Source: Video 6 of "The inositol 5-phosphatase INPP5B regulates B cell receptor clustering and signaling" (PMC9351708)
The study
The authors use DT40 cells, a chicken B cell line, to test what the inositol 5-phosphatase INPP5B, an enzyme that acts on the membrane lipid PI(4,5)P2, does in the response to B cell receptor stimulation. Both INPP5B alleles carry an auxin degron tag, so adding auxin rapidly degrades the protein.

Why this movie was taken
It is the INPP5B-depleted (auxin-treated) condition; a companion movie shows vehicle-treated controls. Cells stably express LifeAct-EGFP, a probe for F-actin. They are dropped onto glass coated with anti-IgM antibody, which serves as a surrogate surface antigen, and imaged live by TIRF microscopy at 39.5-41°C from about the time they land. TIRF (penetration depth 100 nm) shows only the part of the cell next to the glass. Single panel, one channel, shown in pseudo-colour (apparently blue for low signal through to red and white for high). The printed clock runs from 00:00 to 07:12, read as min:s, so about 2 s per frame. Scale bar 10 µm.

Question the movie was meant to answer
In B cells lacking INPP5B, how is F-actin at the contact with the antibody-coated glass distributed, and how, if at all, does it change with time?

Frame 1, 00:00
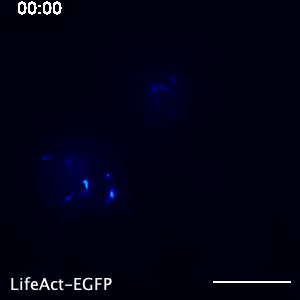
These are DT40 B cells settling onto glass coated with anti-IgM, which engages their B cell receptors as antigen on another cell's surface would. In B cells generally, receptor engagement triggers Syk and PLCγ2 signalling and drives Arp2/3-dependent actin assembly, so the cell spreads. F-actin is then typically cleared from the contact centre and kept in a peripheral ring, which is thought to let receptor clusters move and signal. PI(4,5)P2 sits at the junction of these processes: it is the substrate of PLCγ2 and PI3K, and it favours filament assembly and membrane-cortex attachment while restraining cofilin. INPP5B removes its 5-phosphate. With INPP5B degraded, the experiment asks whether cortical actin can still be remodelled, or whether excess PI(4,5)P2 might hold it in place.

The cells are at the earliest stage of contact. LifeAct reports F-actin near the glass only as separate short streaks and spots: a few scattered over roughly 9 µm in the lower cell (or possibly two adjoining cells), and a fainter, branched group about 4 µm across in the other. These are probably the tips of microvilli or ruffles touching down first, with most of the cortex still beyond TIRF reach. No continuous actin sheet or ring exists yet, so the sparse signal cannot be read as clearance.

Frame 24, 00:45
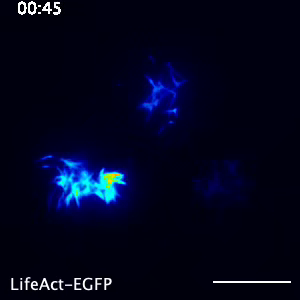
The INPP5B-depleted cells are spreading from their first contacts and building F-actin at the antigen surface, so losing the enzyme does not prevent this early step. In the lower cell or pair, one initial contact enlarges first and sends out a finger-like projection by about 16 s. Streaks then multiply around its neighbour, and by 45 s the two patches have joined into a spiky, F-actin-rich contact about 11 µm across. The gap closing does not settle whether this is one cell or two.

Receptor-driven Arp2/3 assembly probably contributes, with bundled filaments in the spikes, but cortex settling into TIRF range would also raise LifeAct signal. The upper cell lags, extending a sparse branched network mainly after 24 s, and a third cell is just making contact.

F-actin is densest within the contact, with no peripheral ring. At this stage that reflects early spreading and is not yet evidence of failed clearance.

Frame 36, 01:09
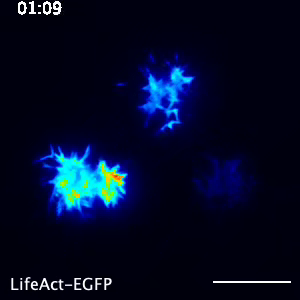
The INPP5B-depleted cells are turning scattered contacts into continuous actin-rich footprints. In the lower pair, F-actin fills the spaces between streaks, and the left lobe grows mainly sideways to the pair's long axis, from about 6 to 9 µm including spikes. New spikes extend from its upper edge by about 62 s. They are probably bundled filaments probing the antibody surface, with Arp2/3-branched actin filling in behind them, though membrane flattening into TIRF range would look similar. Each lobe now has its own fringe of spikes and a waist persists between them, which makes two abutting cells more likely.

The upper cell repeats this sequence later: its branches thicken, a small loop near its edge fills by about 63 s, and a larger gap enclosed by them in its interior narrows without closing. That gap was probably membrane not yet against the glass, so gaps at this stage are not clearance. The third cell spreads broadly but stays dim, perhaps from low LifeAct expression.

F-actin is still accumulating in the contact interior, with patchy dense foci and no ring.

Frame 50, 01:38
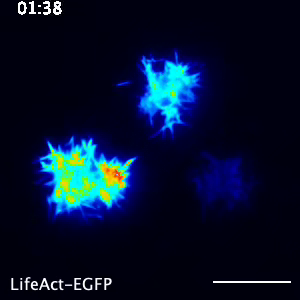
The INPP5B-depleted cells are still spreading quickly while they consolidate their first contacts, and F-actin is being added across the contact interior. Since 1:09 the upper cell's footprint has grown from about 25 to 45 µm² and the lower pair's from about 58 to 80 µm². In the upper cell, branches merge into a nearly continuous sheet, the open loops near its lower edge fill by about 84 s, and small dense foci appear inside. Its interior gap shrinks further but stays distinct. It was probably left behind as membrane settled unevenly, not cleared.

In the lower pair, dense foci multiply and now also lie near the left lobe's advancing upper edge. Actin around them is retained, so this is not a ring. The right lobe sends out a spike about 2 µm long between roughly 84 and 88 s, probably a filament bundle that the antibody contact helps stabilise. The waist is filling in, which weakens it as evidence for two cells.

Continued Arp2/3-driven assembly would fit, as would closer cortex-glass apposition. The third cell also spreads but stays dim.

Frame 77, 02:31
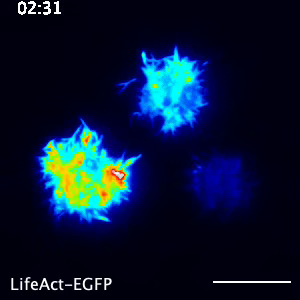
The INPP5B-depleted cells are still extending their edges, but they add F-actin to the contact interior instead of clearing it. In the lower pair, separate foci enlarge and partly merge into a broad dense band across the left lobe, mostly after about 2:14. The right lobe's focus fluctuates but ends clearly larger and denser. The upper edge advances about 2 µm into a pointed protrusion, and a new dense focus forms behind its tip by about 2:04 and remains. Assembly outpacing disassembly would explain this, perhaps because retained PI(4,5)P2 restrains cofilin, but that is a guess; closer apposition could contribute.

In the upper cell, a thinner actin sheet fills between spikes, especially along the lower right flank, rounding the footprint as Arp2/3-driven spreading would. Its interior gap is still distinct though less deep, and one loop at its upper edge remains open, now only narrowed. Neither gap expands, so neither suggests clearance. The detached streak nearby becomes a Y, probably a filopodium touching down.

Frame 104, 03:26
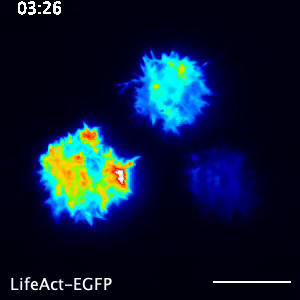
The INPP5B-depleted cells are shifting from spiky probing to rounded, filled-in footprints, while F-actin stays densest inside the contact. In the upper cell, the tall spikes shorten and a thin actin sheet fills out both flanks, widening the contact to nearly 10 µm. Branched assembly between bundles, or spike resorption as membrane settles, would fit. Its thinner margin surrounds a denser middle, the reverse of a cleared centre with a peripheral ring. The Y-shaped streak now joins the cell edge, supporting a filopodium.

In the lower pair, F-actin behind the pointed protrusion peaks around 2:50–3:00, then occupies a broad patch near its blunted tip. The side focus persists, elongating along the edge. The broad band weakens and recovers, so my earlier account of steady accumulation was too strong: actin probably turns over, or apposition varies, without net clearance. Persistent PI(4,5)P2 could favour retention, but lipid is not measured here.

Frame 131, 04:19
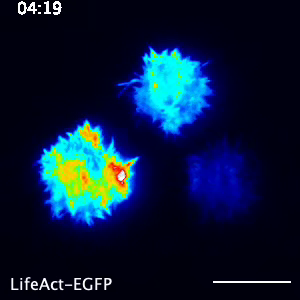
The INPP5B-depleted cells have largely stopped spreading but keep remodelling actin within nearly fixed footprints, about 10 µm across in the upper cell and 12 µm in the lower pair. In the pair, F-actin first strengthens along the upper left margin, peaking near 3:32, then fades there and is lowest at about 4:11 to 4:19. The dense band ends mostly interior, the opposite of moving actin outward into a ring. The side focus persists. The pointed protrusion's focus stretches along its flank; its peak at 4:12 coincides with brightening across the pair but not in the upper cell, so pair-wide assembly or closer apposition is likelier than a change in illumination. The neighbouring spike shortens by 3:43 and regrows, while another emerges nearby after about 3:52, showing that filament assembly continues.

The upper cell's large dense focus disperses into small spots and its interior becomes more even, without a cleared centre. The pair's off-centre pale area dims slightly without widening and is not clear evidence of clearance.

Actin can therefore still be rearranged locally. In other B cells, cofilin loss impairs central clearance (PMC8076898). Loss of INPP5B may likewise impair coordinated central disassembly, perhaps through PI(4,5)P2-restrained cofilin or persistent assembly, but neither is measured here.

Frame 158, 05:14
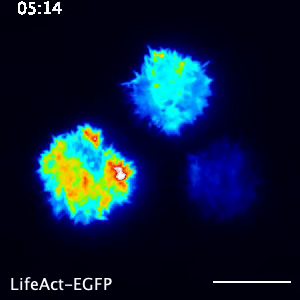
The INPP5B-depleted cells keep their spread area while individual spikes retract and actin-rich foci persist, so edge filaments turn over; the lower pair loses F-actin signal in one local zone, but not across its middle. Its pale area below the blunt protrusion, slight at 4:19, becomes distinctly paler and widens from about 2 to 7 µm², mostly after 4:50. Local actin loss or membrane lifting could explain this. It stays off-centre, with dense actin still across the middle.

The roughly 2 µm spike beside the side focus is a stub by 4:38, partly returns around 4:55 and is nearly gone by 5:14. The focus itself widens as a second dense spot appears beside it by 4:48 and then merges with it. Its persistence suggests continuing local assembly or slow disassembly, which retained PI(4,5)P2 could favour. The dense band again reaches toward the left margin by 5:14, so its earlier withdrawal was fluctuation rather than steady inward movement.

The upper cell holds its 10 µm footprint; its small spots flicker, its dim gaps do not expand, and its middle remains denser than its flanks.

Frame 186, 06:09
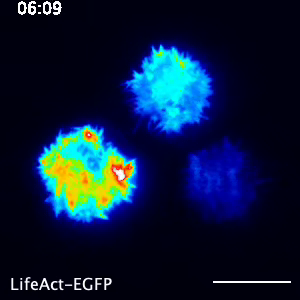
The INPP5B-depleted cells keep rearranging F-actin within fixed footprints, and the lower pair briefly builds actin along part of its edge without emptying its interior. From about 5:38 to 5:59, dense F-actin lines the upper left margin, reaching toward the blunt protrusion, then weakens by 6:09. The off-centre pale area widens with it, to about 9 µm² near 5:47, then returns to about 6 µm². This is the closest approach to an edge arc beside a depleted zone so far, but it is partial and short-lived, and the dense band still crosses the middle. Edge assembly therefore still occurs; what is missing is sustained central loss, perhaps because PI(4,5)P2 keeps restraining cofilin or supporting assembly, though neither is measured.

The protrusion's elongated patch condenses into a compact focus near its tip by 5:52. The side focus stays densest, and the spike beside it regrows by 5:31, confirming renewed local polymerisation. The pair dims near 5:20 and 5:38 and peaks at 5:49 with no matching change in the upper cell, so its own apposition or assembly is likelier than illumination. The arc brightens beyond that general rise.

The upper cell loses its right-hand spike and its foci fade, yet its middle remains denser than its flanks. The dim third cell extends a thin process, probably a filopodium.

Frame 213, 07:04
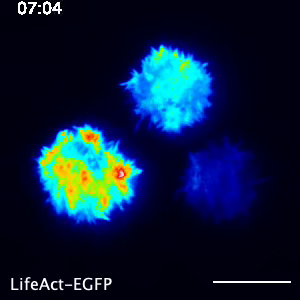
The INPP5B-depleted cells reach seven minutes with F-actin still spread across the contact, but local disassembly is clearly possible. In the lower pair, the long-lived side focus holds until about 6:50, then loses more than half its dense area within about ten seconds, leaving a small core by 7:04. The upper cell does not dim alongside it, which argues against bleaching or weaker illumination, and the rest of the pair dims briefly but recovers while the focus does not. Net filament loss is likely, though local membrane lifting could contribute. This weakens my earlier idea that the focus persists because its actin cannot disassemble. The edge spike above it disappears as another extends directly outward from the focus between 6:45 and 7:04, so polymerisation continues nearby.

The dense band becomes patchier and some actin again lines the upper left margin, yet the band still crosses the middle and the off-centre pale area ends no larger than it began. The upper cell briefly forms a dense streak at 6:19 and lengthens a left-hand spike, while its middle stays filled. What is missing is therefore coordinated central clearance, not turnover itself; whether excess PI(4,5)P2 is responsible needs the control and lipid measurements.

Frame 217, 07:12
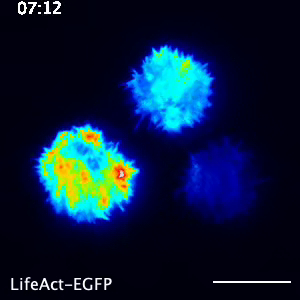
The INPP5B-depleted cells end the movie much as they were eight seconds earlier, with small edge adjustments and no shift toward central actin clearance. In the upper cell, the left-hand spike loses LifeAct signal near its tip in the last few seconds, while a dense patch near the opposite upper edge strengthens slightly. Filament loss and assembly could explain these changes, but so could the spike lifting or the membrane settling. In the lower pair, the spike beside the side focus shortens by about 0.5 µm and the focus keeps its small dense core, so its earlier shrinkage does not continue.

The dense band still crosses the pair's interior, the pale area stays off-centre, and the upper cell's middle remains denser than its flanks. After seven minutes, then, actin turns over locally but never organises into a sustained ring around a cleared centre. Retained PI(4,5)P2 favouring assembly or restraining cofilin remains a plausible cause, but attributing this to INPP5B loss requires the vehicle-treated control.

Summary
INPP5B-depleted B cells landed on anti-IgM, which engages their receptors. At 0:00, LifeAct showed only scattered F-actin contacts. By 0:45–1:38, the contacts had merged into spiky, fast-growing footprints, probably through receptor-driven Arp2/3 assembly plus bundled filaments, although membrane settling into TIRF range would also add signal. By 3:26, thin actin sheets had rounded the footprints, which then stayed near 10 µm in the upper cell and 12 µm in the lower pair (or single cell).

From then to 7:12, these cells remodelled actin within nearly fixed contacts. Spikes shortened and regrew, an off-centre pale zone deepened in the pair by about 5:14, a margin arc came and went around 5:38–6:00, and the long-lived side focus shrank after about 6:50. The middle stayed actin-rich throughout. INPP5B normally removes the 5-phosphate from PI(4,5)P2, a lipid that favours assembly and cortex attachment and restrains cofilin. Retained PI(4,5)P2 might therefore prevent coordinated clearance while allowing local turnover. In other B cells, cofilin depletion impairs central clearance (PMC8076898). Neither lipid nor cofilin was measured in these cells, but in the companion EGFP-Tubby movies the PI(4,5)P2 probe stays high across a depleted cell's contact to at least 6:41, whereas it falls in a control cell's centre after about 3:30.

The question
F-actin accumulates across the contact during spreading, then remains there without forming a sustained peripheral ring around a cleared centre. The movie shows this clearly for these few cells over seven minutes. The frames at 1:38, 3:26, 6:09 and 7:12 show it: the upper cell's middle stays denser than its flanks, and a dense band crosses the lower pair, whose pale zone is about 3 µm off-centre and stops expanding. The dim third cell also looks filled, with no ring, but its signal is weak. Actin does change with time, through local foci, edge arcs and spikes. The companion vehicle-treated movie differs: its two contacts (at least two cells) spread to about 160 and 215 µm² by 7:09, against about 70 to 115 µm² here, and by about 5:14 their interiors have fallen to roughly the brightness of the rim, with a thin bright edge visible by 6:09, most clearly in one. Their clearance is partial, but the contrast supports INPP5B loss as the cause of retention and poor spreading; more cells are needed.

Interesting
1. The lower pair keeps one intense focus beside its edge from before 3:26 until about 6:50, then most of it shrinks within about ten seconds. It could be a local assembly site, perhaps at clustered receptors, or a site of close membrane apposition. In other B cells, Arp2/3 makes actin foci that are highly dynamic (PMC6917489), so one lasting minutes may be a different structure. Confidence in its persistence is high, in its cause low. Two-colour TIRF of receptor and actin, with FRAP of LifeAct and EGFP-actin, would test this.

2. A pale zone in the lower pair grows from about 2 to 7 µm² between 4:19 and 5:14, reaches about 9 µm² near 5:47 as the margin arc appears, and is about 5 µm² at 7:12. It could be an aborted, misplaced clearance, lifted membrane or a boundary between two cells. Confidence in the change is moderate, in its cause low. A membrane dye with interference reflection imaging would separate these.

3. Footprints still bear spikes at 7:12, long after spreading has slowed, whereas the companion control cells start equally spiky but become much smoother-edged by about 5:14. Filament bundling or formin activity may continue, possibly enhanced by PI(4,5)P2, or spikes may remain because a broad advancing sheet does not fill them in. Confidence is high that spikes persist, moderate that INPP5B loss matters. Spike counts and lifetimes in more cells, with formin or Arp2/3 inhibition, would test it.

